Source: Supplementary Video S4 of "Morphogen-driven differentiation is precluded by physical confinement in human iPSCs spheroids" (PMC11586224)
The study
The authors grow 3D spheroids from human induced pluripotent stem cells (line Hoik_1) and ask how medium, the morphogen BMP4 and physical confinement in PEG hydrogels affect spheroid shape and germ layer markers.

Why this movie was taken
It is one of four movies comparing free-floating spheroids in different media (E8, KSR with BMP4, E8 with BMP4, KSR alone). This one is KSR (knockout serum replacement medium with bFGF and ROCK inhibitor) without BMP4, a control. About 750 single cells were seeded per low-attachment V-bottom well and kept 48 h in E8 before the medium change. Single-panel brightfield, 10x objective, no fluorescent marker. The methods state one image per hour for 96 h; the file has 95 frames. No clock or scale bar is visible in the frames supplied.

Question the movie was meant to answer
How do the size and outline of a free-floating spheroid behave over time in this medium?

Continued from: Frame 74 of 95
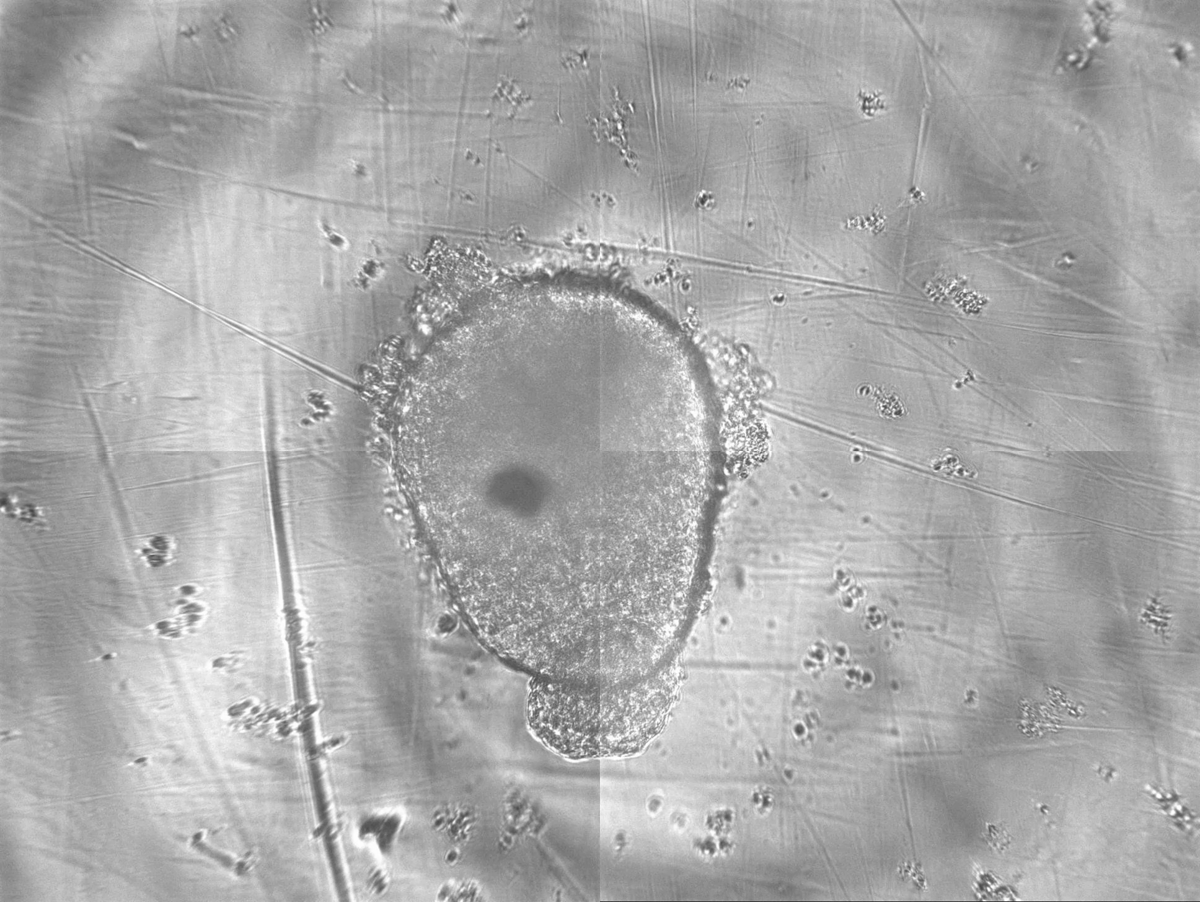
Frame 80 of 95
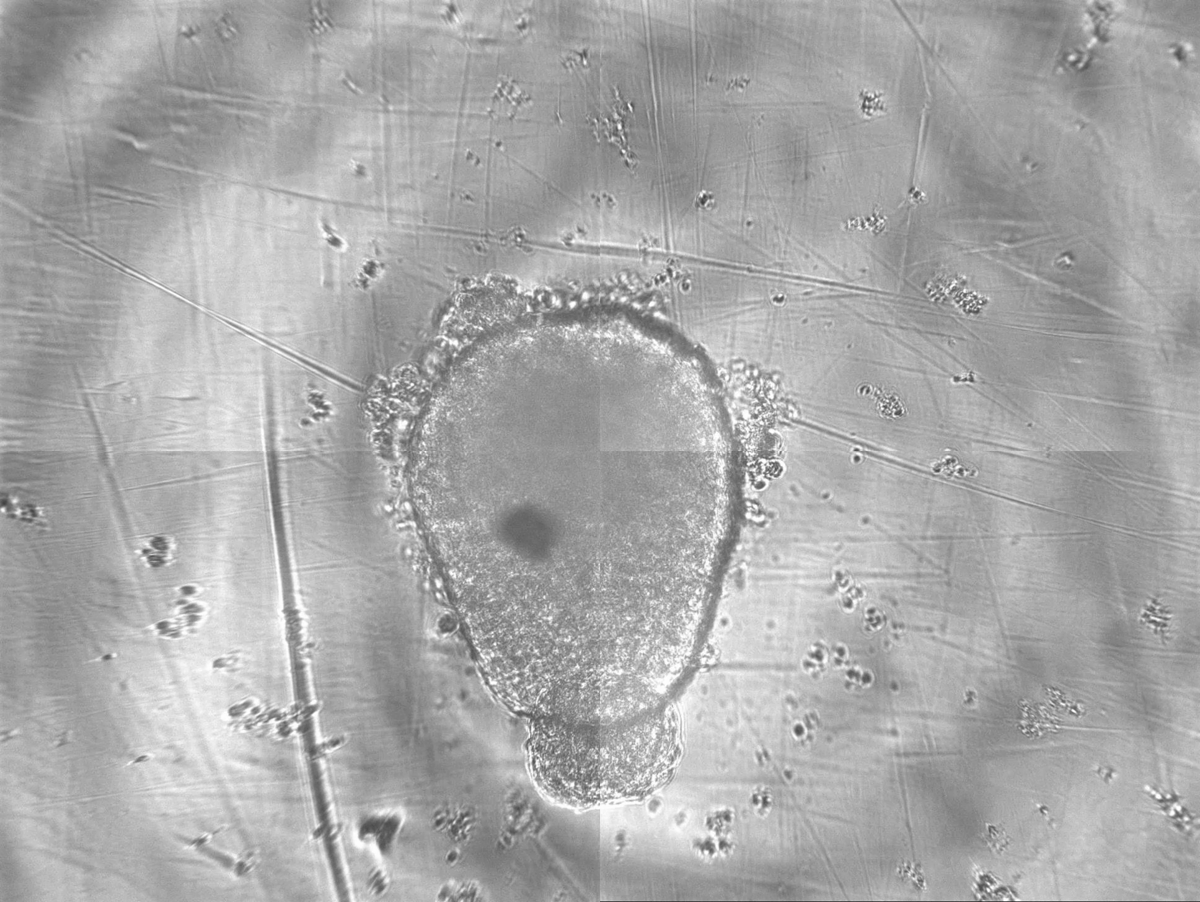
The spheroid has largely stopped turning and now slides toward its lobe end, reversing its previous direction. The lobe swings slightly one way for two hours, then drifts back, leaving a net turn of only about 5 degrees. The slide begins in the third hour, is quickest over the next two, then slows. Body, lobe, embedded patch and most attached clumps travel together, while floor cells stay put. A reversal without reorientation fits passive resettling in the well better than directed crawling.

The body tapers more evenly toward the lobe, whose exposed part grows by roughly 15-20%. The body's rim still crosses the lobe's base, and the lobe's own curved edge can be followed a short way inside the body's outline. The two therefore probably overlap at different heights rather than blending, and a slight change in overlap could account for some of the lobe's apparent growth.

Projected area rises a little here, and by roughly a third since frame 46. If volume scaled with the outline, that is about 1.5-fold in 34 hours, a doubling time near two days. The spheroid is thus still growing, but slower than in its first day and a half. Reduced division, death, shedding or compaction could each explain the slowing; none is measured.

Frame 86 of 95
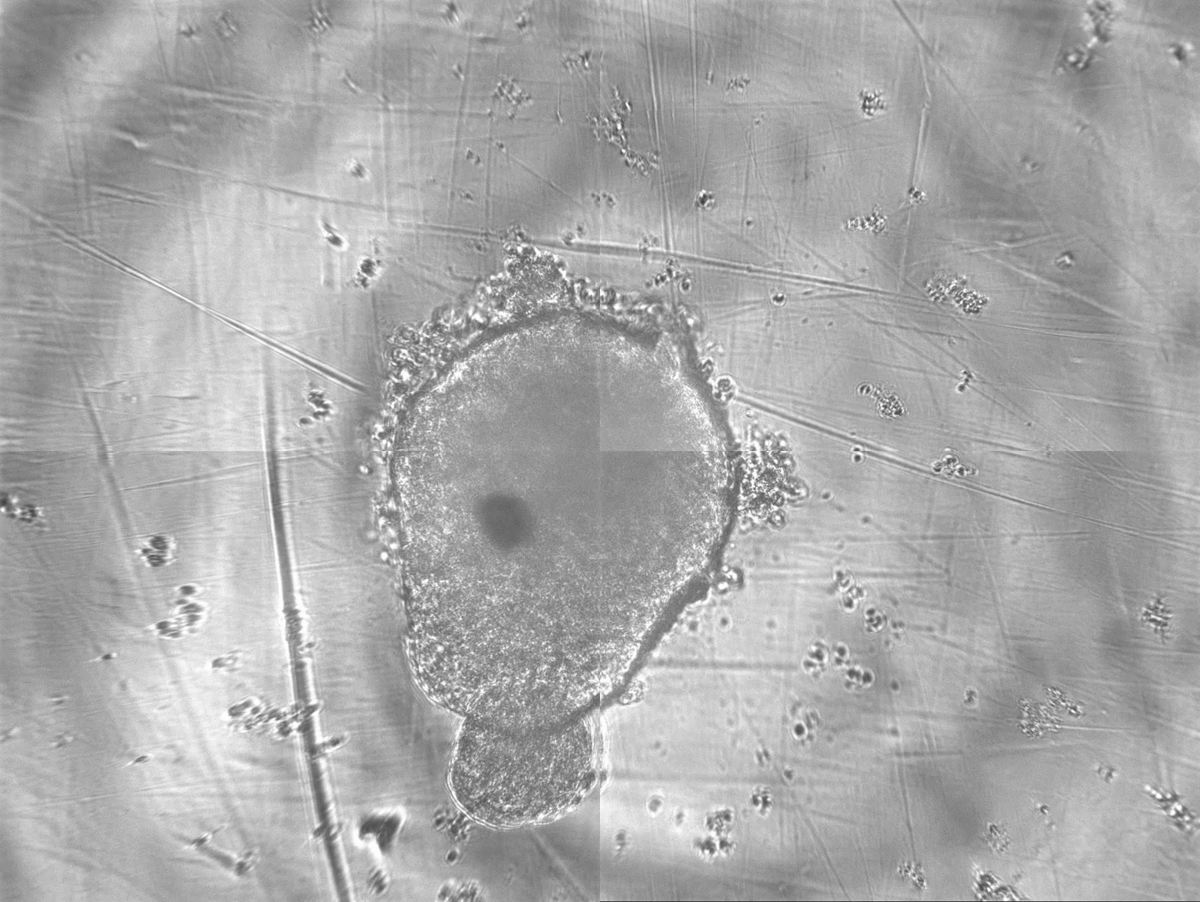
The spheroid turns again as one cohesive body, and its lobe is becoming more distinct. The lobe, the embedded patch and the clumps on the far flanks move around the body in the same sense, with the lobe and clumps turning by about 15 degrees. The lobe moves early, nearly pauses for two hours, then swings on in the last two. Floor cells stay put, so passive resettling still fits.

The lobe projects slightly farther, and its scalloped edge becomes smoother and rounder, perhaps as its cells compact under surface tension. Its curved edge still continues inside the body's outline, so the two probably overlap at different heights.

The body loses its even taper: the patch-side flank fills out beside the lobe, while the opposite flank straightens below a blunt corner. Tilt or uneven surface tension could do this. Projected area rises by no more than about 5%, too little over six hours to separate slow growth from a changed profile.

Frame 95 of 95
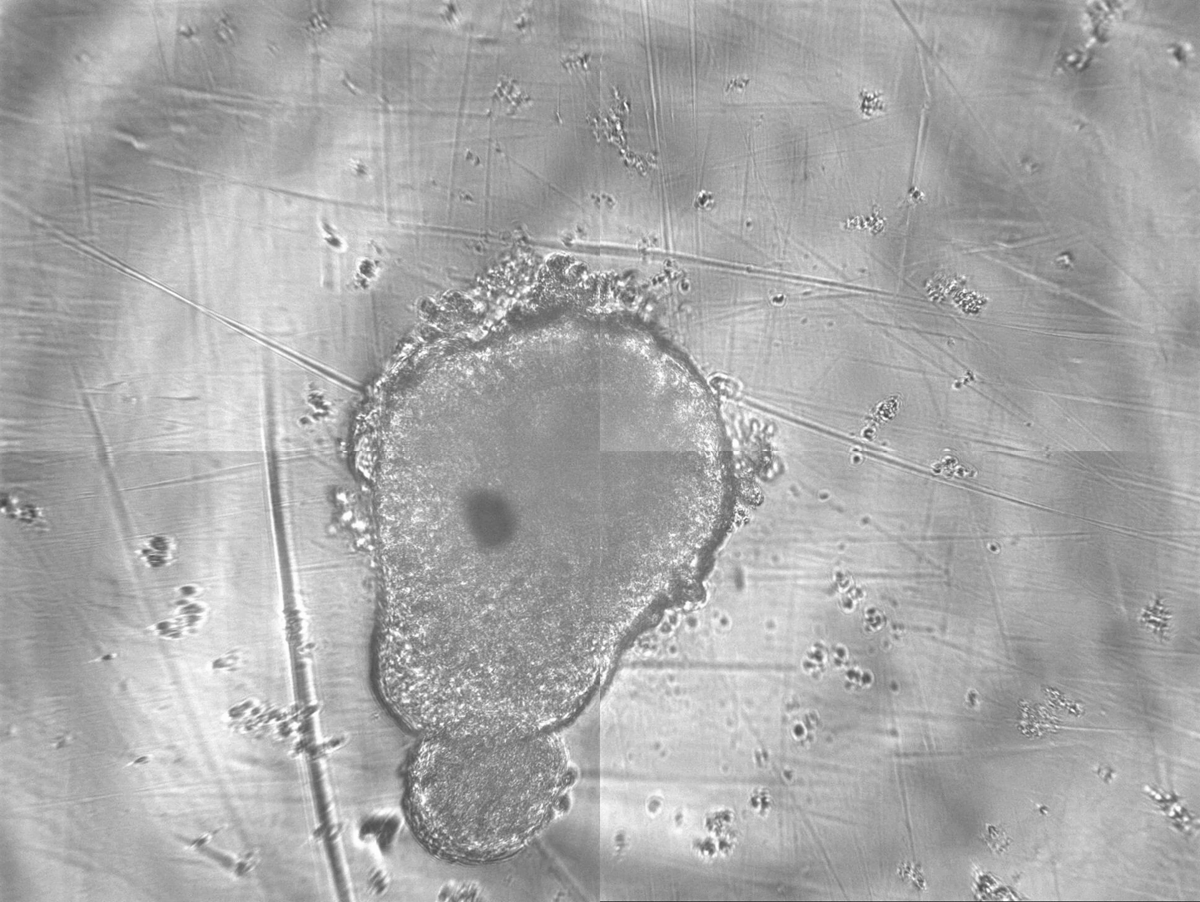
The spheroid now reshapes more than it turns, ending as an elongated body with a rounder lobe at its narrow end. Over about nine hours the body shifts briefly away from the patch side, returns within roughly two hours, then drifts little. The lobe swings by only about 5 degrees, and the flank clumps do not all move in one sense, so rigid rotation explains less here.

The lobe's tip extends progressively as the flank opposite the patch becomes concave. The lobe's curved edge inside the body's outline fades, leaving a notched neck with only a faint line across it, so lobe and body probably overlap less. Tilt may have unfolded them, or growth and local tension may be separating the two regions. Dark rims now border the lobe and lower patch-side flank, consistent with compaction or altered focus.

Projected area rises by about 10%, and the exposed lobe by more than a quarter. Both fit continuing growth that is relatively faster in the lobe, though unfolding would exaggerate it. In this single spheroid, cohesion persists through the movie but a rounded form does not; germ-layer identity remains untested.

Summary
Pluripotent cells in this aggregate probably adhere through cadherin junctions, while cortical tension rounds the tissue and division enlarges it; none of these was measured. At roughly one frame per hour, the spheroid first enlarges quickly, then rounds and gains a smoother margin by about 14 h (frame 15). A shoulder seen from about 18 h becomes a lobe by 26 h, which shifts along the flank by 38 h. From about 44 h the aggregate slides as a cohesive body, probably passively. It turns by roughly 100° in one sense between about 47 and 62 h, pauses, then turns back by roughly 70° by 94 h, mostly before frame 74. From frame 56 the lobe and the embedded dark patch turn together. By 94 h a smooth, rounded lobe is joined to the tapered body by a neck.

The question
The movie answers this partly. In this one spheroid, projected area grows to about 1.7 times its starting value by frame 39 and about 2.6 times by frame 95, with faster relative growth early. The outline does not stay round: it rounds temporarily (frame 15), forms a lobe (frames 27 and 39), and becomes pear-shaped, then necked (frames 69 and 95). Cohesion persists despite loose marginal cells. Rolling, tilt and flattening prevent reliable volume estimates, and there is no scale bar.

The paper's other three movies give a comparison, if their file order matches the listed media. The E8 spheroid stays nearly round and grows about 5.5-fold in area; E8 with BMP4 also stays compact, growing only about 2.3-fold; KSR with BMP4 becomes multi-lobed. Loss of roundness would then go with KSR rather than with BMP4. With one spheroid per condition and unconfirmed labels, this is a lead, not proof that KSR causes the shape.

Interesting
The lobe changes from a scalloped, rimless cap (frame 56) to a larger, smooth, dark-rimmed bud (frame 95). Its exposed area roughly doubles between frames 69 and 95, while the main body's grows by about 15%. It may be locally growing tissue that compacts into a separate domain, although unfolding from beneath the body would exaggerate the gain. I am moderately confident that it enlarged, but unsure of its identity. Light-sheet imaging with E-cadherin, OCT4 and germ-layer markers, plus EdU and ROCK inhibitor washout, would test this.

The dark patch stays compact and eccentric, and does not enlarge while tissue extends beyond it, so it does not behave like a necrotic core expanding as diffusion worsens. It could be trapped dead cells or a dense focus; confidence is low. Viability and caspase staining of cleared spheroids would help.

The spheroid turns and later turns back, with a roughly constant angle between lobe and patch from frame 56. Near-rigid rotation is fairly secure; passive resettling is only probable. Tracking fixed or myosin-inhibited spheroids alongside inert beads in the same wells would separate passive from cell-driven motion.

